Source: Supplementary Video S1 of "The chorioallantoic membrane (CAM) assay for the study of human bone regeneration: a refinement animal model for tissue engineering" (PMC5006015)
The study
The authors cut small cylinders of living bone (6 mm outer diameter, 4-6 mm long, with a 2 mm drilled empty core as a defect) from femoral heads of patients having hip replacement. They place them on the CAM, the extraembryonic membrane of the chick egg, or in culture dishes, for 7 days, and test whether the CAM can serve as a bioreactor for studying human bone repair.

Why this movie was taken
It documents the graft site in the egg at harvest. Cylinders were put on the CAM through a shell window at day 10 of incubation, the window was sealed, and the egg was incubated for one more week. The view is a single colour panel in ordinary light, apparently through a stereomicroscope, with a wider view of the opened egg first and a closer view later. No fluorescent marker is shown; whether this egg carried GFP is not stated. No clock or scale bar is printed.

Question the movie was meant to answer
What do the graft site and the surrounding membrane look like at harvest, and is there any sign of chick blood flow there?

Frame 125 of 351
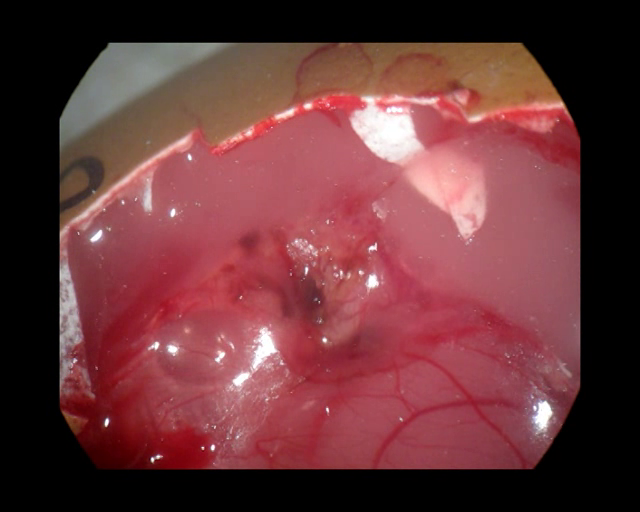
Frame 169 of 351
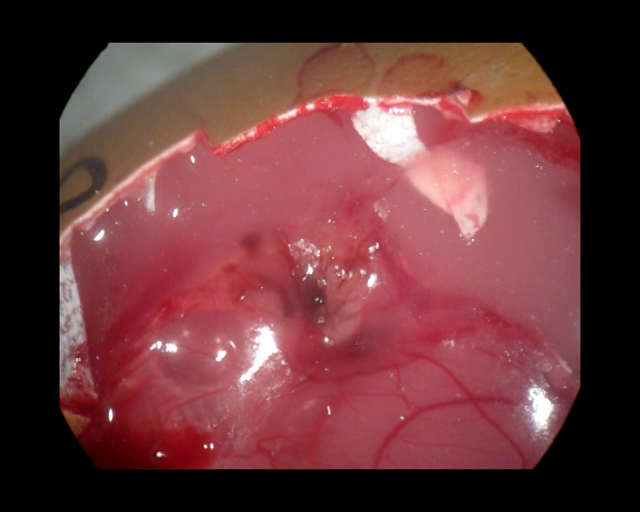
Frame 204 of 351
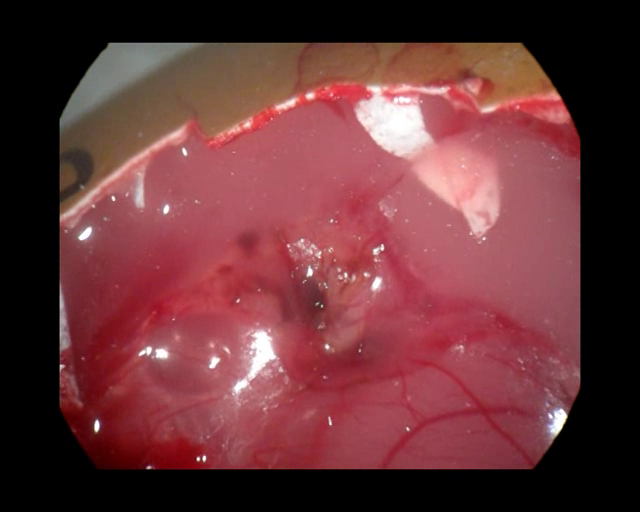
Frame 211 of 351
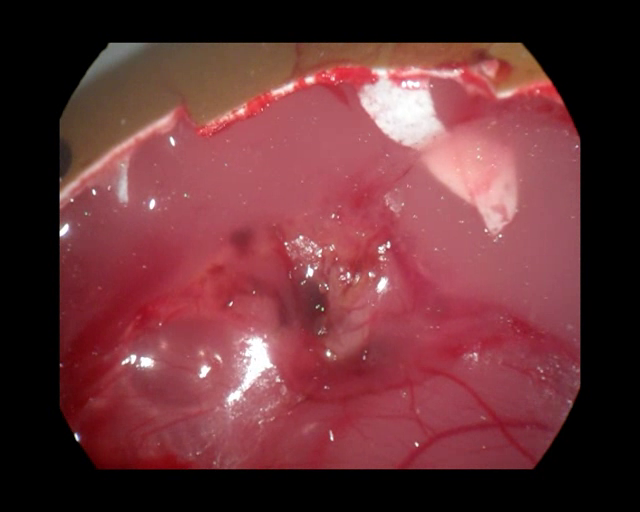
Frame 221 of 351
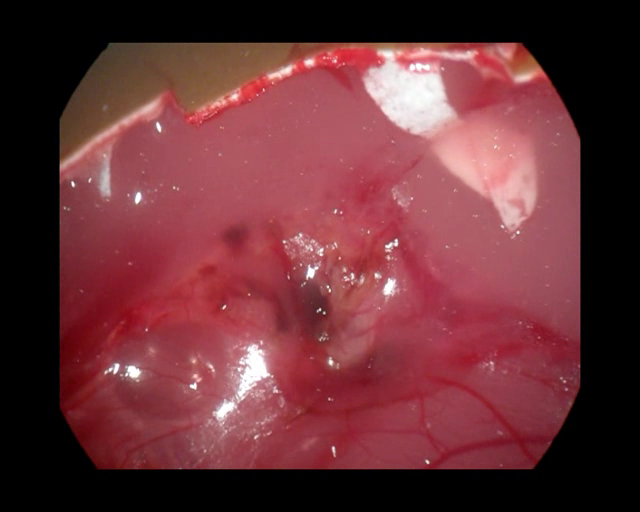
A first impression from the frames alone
Larger lifts keep step with the beat, about one in three, with one slip to four. The notes record a regular lift about every 9.8 frames. Lifts up to twice as large came near frames 90, 119, 148, 246, 305 and 334, mostly at multiples of about 29 frames, with one four-beat gap. A purely random embryo twitch would not be expected to start when a beat is due. The pattern could be a second oscillator loosely locked to the heart (body, limb or early breathing-type movement), a grouped cardiac rhythm with every third stroke stronger, or beating between two independent rhythms. A single slip in otherwise steady grouping is what loose coupling could give. The sample is short, and the cause is inference.

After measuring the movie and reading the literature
Separate jerks ride on a graft's heartbeat-like motion
In one film of a human bone graft on a chick egg membrane, seven of 35 heartbeat-like lifts were larger because a second movement, probably the embryo shifting, was added, with no lock to the beat detected.

What cannot be tested comes first: there is one egg, no ECG, no sedation and no visible embryo part. The cause of either motion is therefore inference.

The graft bobs with a regular, heartbeat-like rhythm. Measured against the shell and corrected for zoom, it rises fast and sinks slowly 35 times, about every 9.8 stored frames. The supplement calls this beating micro-movement.

The first reader was right that some lifts are larger. Seven of 35, rising at frames 90, 119, 148, 187, 246, 305 and 334, are 1.3 to 1.8 times the usual height and do not overlap the ordinary range. Frame 187 had been missed, and 246 is weak and near a zoom. The share is one in five, not one in three.

The timing claim is not supported. One source frame is missing after every five stored, so time had to be corrected. With the average beat removed, each large lift becomes a separate pulse. Onsets range from phase 0.25 to 0.93. No lock to each beat (p=0.22) or to every third (p=0.38) is detected, while a tight lock would have been found 98% of the time. Against this reading, five of seven onsets lie late in the cycle and pulse peaks give p=0.057, so weak locking remains possible. Choosing events by height also favours pulses that meet a beat's rise.

The pulses are a different movement from the beat. A stronger stroke should enlarge the beat's own motion map. In the four events filmed with a still camera, the extra motion opposes that map slightly (r -0.15 to -0.24, 4 of 4), while artificially enlarged ordinary beats match it (r 0.27 to 0.69, 7 of 7). The lower membrane is dragged to the right in events and to the left in ordinary beats. The three close-view events were not tested this way. A sideways detector also finds a pulse near frame 50 that hardly lifts the graft.

The most likely source is ordinary spontaneous movement of the day-18 embryo. Chick egg videos already contain a heart signal plus slow embryo movement (PMC6891743), and embryo kicks and glides that disturb scaffolds on this membrane are known (PMC4616043). A slower rhythm near 38 ticks is hinted at by spectra but is no better than spaced random events (p=0.19). The source paper does not mention the larger lifts in the passages read, and the figures opened show no motion trace. The practical point is modest: not all graft motion in this film should be read as pulsation.

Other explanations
(1) Every third heart stroke stronger: about 0.02. For: nearest-beat gaps. Against: direction map opposes it in 4 of 4 tested events with a working positive control.
(2) Second rhythm loosely locked to the beat or 3:1: about 0.06. For: five of seven onsets late in the cycle, pulse peaks p=0.057. Against: onset tests p 0.10-0.23 and at least 0.37 for 3:1; the sideways detector gives p=0.10 and 0.82.
(3) Independent quasi-rhythmic movement, breathing-like or membrane contraction, near 37-39 ticks: about 0.2, overlapping the best explanation. For: spectral peaks. Against: own-period fit no better than refractory random events, p=0.19; sideways-detector intervals 23-76 ticks.
(4) Handling, camera shake or zoom: about 0.04. Against: shell still (at most 0.10 px) in three of four static-window events; at frame 148 the shell estimate moved 0.77 px in x over the peak-to-trough window, yet after shell subtraction that event matches the others. Event 246 may be partly zoom error.
(5) Missing frames: explain step sizes, not lift heights.

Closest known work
Nearest: PMC6891743 (opened by passage), phone-camera video of chick eggs containing a small cardiac signal plus a slow embryo-movement signal. Same: two separable signals in one optical record. Differs: light intensity in an intact egg, no graft, no lock test in the passages read.
PMC4616043 (opened by passage): gliding and kicking of day-14 embryos filmed through the shell window, able to disturb scaffolds on the CAM; sedation reduces it. Differs: scored by eye, not related to the beat.
PMC4696805 (opened by passage): pulsatile translation of CAM arteries at heart rate. Differs: ex ovo, no body-movement events in the passages.
PMC2700958 (opened by passage): leg movements at E15-E20, 1-10 Hz. Differs: muscle recordings, no heart comparison.
PMC11157058 (opened by passage): ostrich embryo heart and motion signals together. Differs: species and magnetic method.
Searches for beat-locked embryo movement and avian breathing movement returned no matching report by title and opening.
Left as new: only the per-event measurement in this one egg.

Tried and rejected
Even frame clock: rejected, one frame in six missing. Enlarged beat: rejected in 4 of 4 testable events; first done with unmatched windows, then repeated with matched windows. Beat and 3:1 lock: not found at several thresholds. Fixed own period: p=0.19. Sideways motion as second detector: eight events, beat lock p=0.10, three-beat p=0.82; less reliable in zooms and the last 90 ticks. Absolute heart rate not claimed: no clock (about 77 per minute if 15 source frames per second, 153 if 30). Not possible here: ECG, sedation or warming, a second egg. One map script failed on plotting and was rerun.

